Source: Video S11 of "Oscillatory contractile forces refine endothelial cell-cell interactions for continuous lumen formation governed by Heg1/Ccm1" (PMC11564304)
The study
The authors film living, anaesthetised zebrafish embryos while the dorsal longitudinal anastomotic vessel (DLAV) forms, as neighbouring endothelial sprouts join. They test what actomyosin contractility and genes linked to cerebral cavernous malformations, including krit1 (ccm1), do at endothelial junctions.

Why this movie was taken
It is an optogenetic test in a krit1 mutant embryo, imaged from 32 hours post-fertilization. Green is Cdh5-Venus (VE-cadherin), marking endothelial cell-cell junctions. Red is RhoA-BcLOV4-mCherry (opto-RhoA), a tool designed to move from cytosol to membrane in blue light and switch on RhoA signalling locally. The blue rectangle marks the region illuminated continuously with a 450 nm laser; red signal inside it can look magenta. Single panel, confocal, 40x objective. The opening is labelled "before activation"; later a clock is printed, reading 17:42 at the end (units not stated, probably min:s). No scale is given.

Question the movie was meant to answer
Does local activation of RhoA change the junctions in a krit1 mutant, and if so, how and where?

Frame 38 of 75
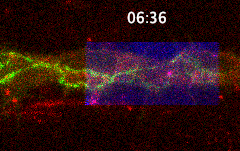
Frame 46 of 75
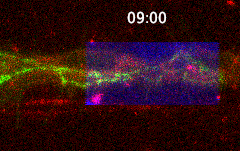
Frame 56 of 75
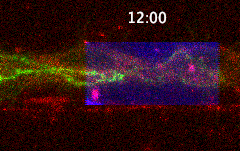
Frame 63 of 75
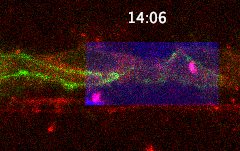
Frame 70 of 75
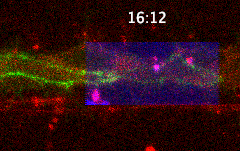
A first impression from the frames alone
Two crossings open in sequence, from the lit cells into the unlit neighbour. Seen: the X-shaped VE-cadherin contact in the light flattens into two strands between 08:06 and 09:18. The ring's outer wall outside the light then leans over (09:54-10:30), and the unlit crossing is replaced by two separate junctions between about 12:54 and 13:30, lasting to the end. Inference: the resolution may spread along one continuous contact, either by tension through cells spanning the boundary or because undoing one twist frees the next. This would make untwisting a property of the chain rather than of each crossing. The notes report the order; the transmission idea is what needs testing. Light-independent remodelling remains possible.

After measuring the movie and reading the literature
Unlit vessel crossing opens; relay not shown
In one krit1-mutant fish vessel, a crossing of cell junctions about 4-8 micrometres outside the light box came apart, but the crossing inside the light did not clearly come apart first and the light-driven protein gathered on both sides of the box edge, so a relay from lit to unlit cells is not shown and its cause is untested.

The tests that would settle cause cannot be run: there is one lit embryo, no krit1 embryo with the tool but without light, no moved box, no z-stack and no single-cell label. What follows is a description of one event.

The unlit half of the first reader's observation is sound. Two VE-cadherin strands run as one at x 32-62 in f53, 4-8 um outside the box, and are apart by f60-63 in all 36 analysis settings, with a gap reaching 16 px. Drift is at most 4 px.

The lit half is weaker. The X near x 107 flattens at f43-47, yet in the same settings the strands are rarely apart there afterwards (median fraction 0.08, range 0-0.42). Short two-strand readings at f48-51 and f60-63, and stronger fading in the light, mean a narrow opening could have been missed. Flattening before unlit opening is therefore seen; two openings in sequence are not.

Three measurements sit poorly with a crossing-by-crossing relay. The unlit joined stretch lengthened about fourfold before opening. It opened from its dark side in 34 of 36 settings, though the lead is only about 45 s. A tangle farther left, after first increasing, fell before the lit X flattened. None excludes tension acting at a distance.

The box edge is also not a clean border. When light came on, opto-RhoA contrast along the junction rose just outside it (1.36-fold) as well as just inside (1.21-fold), in 24 of 24 settings each. A nucleus-like void lies across the edge, and Fig 5G's own marks extend beyond the ROI. Against my reading, the rise at the crossing itself is slight (1.06-fold), the ratio falls deeper in the box, and only one before-light image exists. Direct pull by an edge-spanning cell or ring is my leading inference, not a result.

Light-independent remodelling remains close behind: an unlit krit1 contact of another shape opens in Video S8, whereas S12 and S13 show no clear untying over two hours.

The paper states that light untied this embryo's junctions, and Fig 5G draws the left crossing at 11:42 and its absence at 17:42. It does not note that the crossing lay outside the light. Force passing from lit to unlit cells is known in epithelial pairs with stray light controlled. What is left is a caution for this one experiment: part of the untying drawn happened outside the box, so locality is not shown.

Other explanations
(1) Light-independent remodelling, 35%. For: dark-side-first opening in 34 of 36 settings; far-left tangle changes before the lit X; opening without light in S8. Against: S8 is a different contact; S12 and S13 show no clear untying over 2 h; the paper says contorted mutant junctions persist. My first report said the left pocket widens and drives this. Rechecked: at x 5-18 the gap is already about 20 px by f34 and stays there; at x 18-42 it widens only from about f56, together with the opening (10.5 to 19.5 and 3 to 19 px). Widening is therefore part of the opening, not an earlier cause.
(2) Relay from the lit crossing, 12%. For: the lit X flattens (f43-47) before the unlit crossing opens (f57-63). Against: no lasting lit opening, unlit stretch lengthens first, mostly opposite front. Tension can act at a distance, so direction alone does not exclude it.
(3) Roll or projection, 8%. Drift is at most 2 px across and 4 px along the vessel, against a 16 px gap; no z-stack, so touching versus overlying is unresolved.
(4) Noise or splice: rejected.

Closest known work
Nearest: PMC11564304 (source, opened). Same embryo, untying stated and the left crossing's loss drawn. Left as new: only that this crossing lies 4-8 um outside the ROI, its opening direction, and opto-RhoA contrast rising across the edge.
PMC10511242 (opened, passages): one lit cell of an epithelial doublet makes its unlit neighbour contract actively; light kept 10 um from the junction and stray light controlled. Same: lit-to-unlit transmission. Differs: cultured pairs, forces measured, no crossings; no such control here.
PMC11550478 (opened, passages): same tool and group, local clustering of Myl9a and Rasip1; no untying or spread in passages read.
PMC5477492, PMC5309899 (abstracts only): local RhoA activation propagates traction within a cell / alters intercellular tension.
One search on sequential untwisting found no match.

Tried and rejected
Relay by a lasting lit opening: not found in 36 settings, while the same measure found the unlit opening in all 36 (f60-63). Box edge as a clean lit/unlit cell boundary: contradicted by red contrast on both sides (24 of 24) and a nucleus-like void across it. Pocket widening as a prior cause: dropped, it is simultaneous. Steady early clearing of the left tangle: corrected, it rises first. Red contrast simply following the light: not so, it falls at x 135-180. Drift and splice: too small or absent.

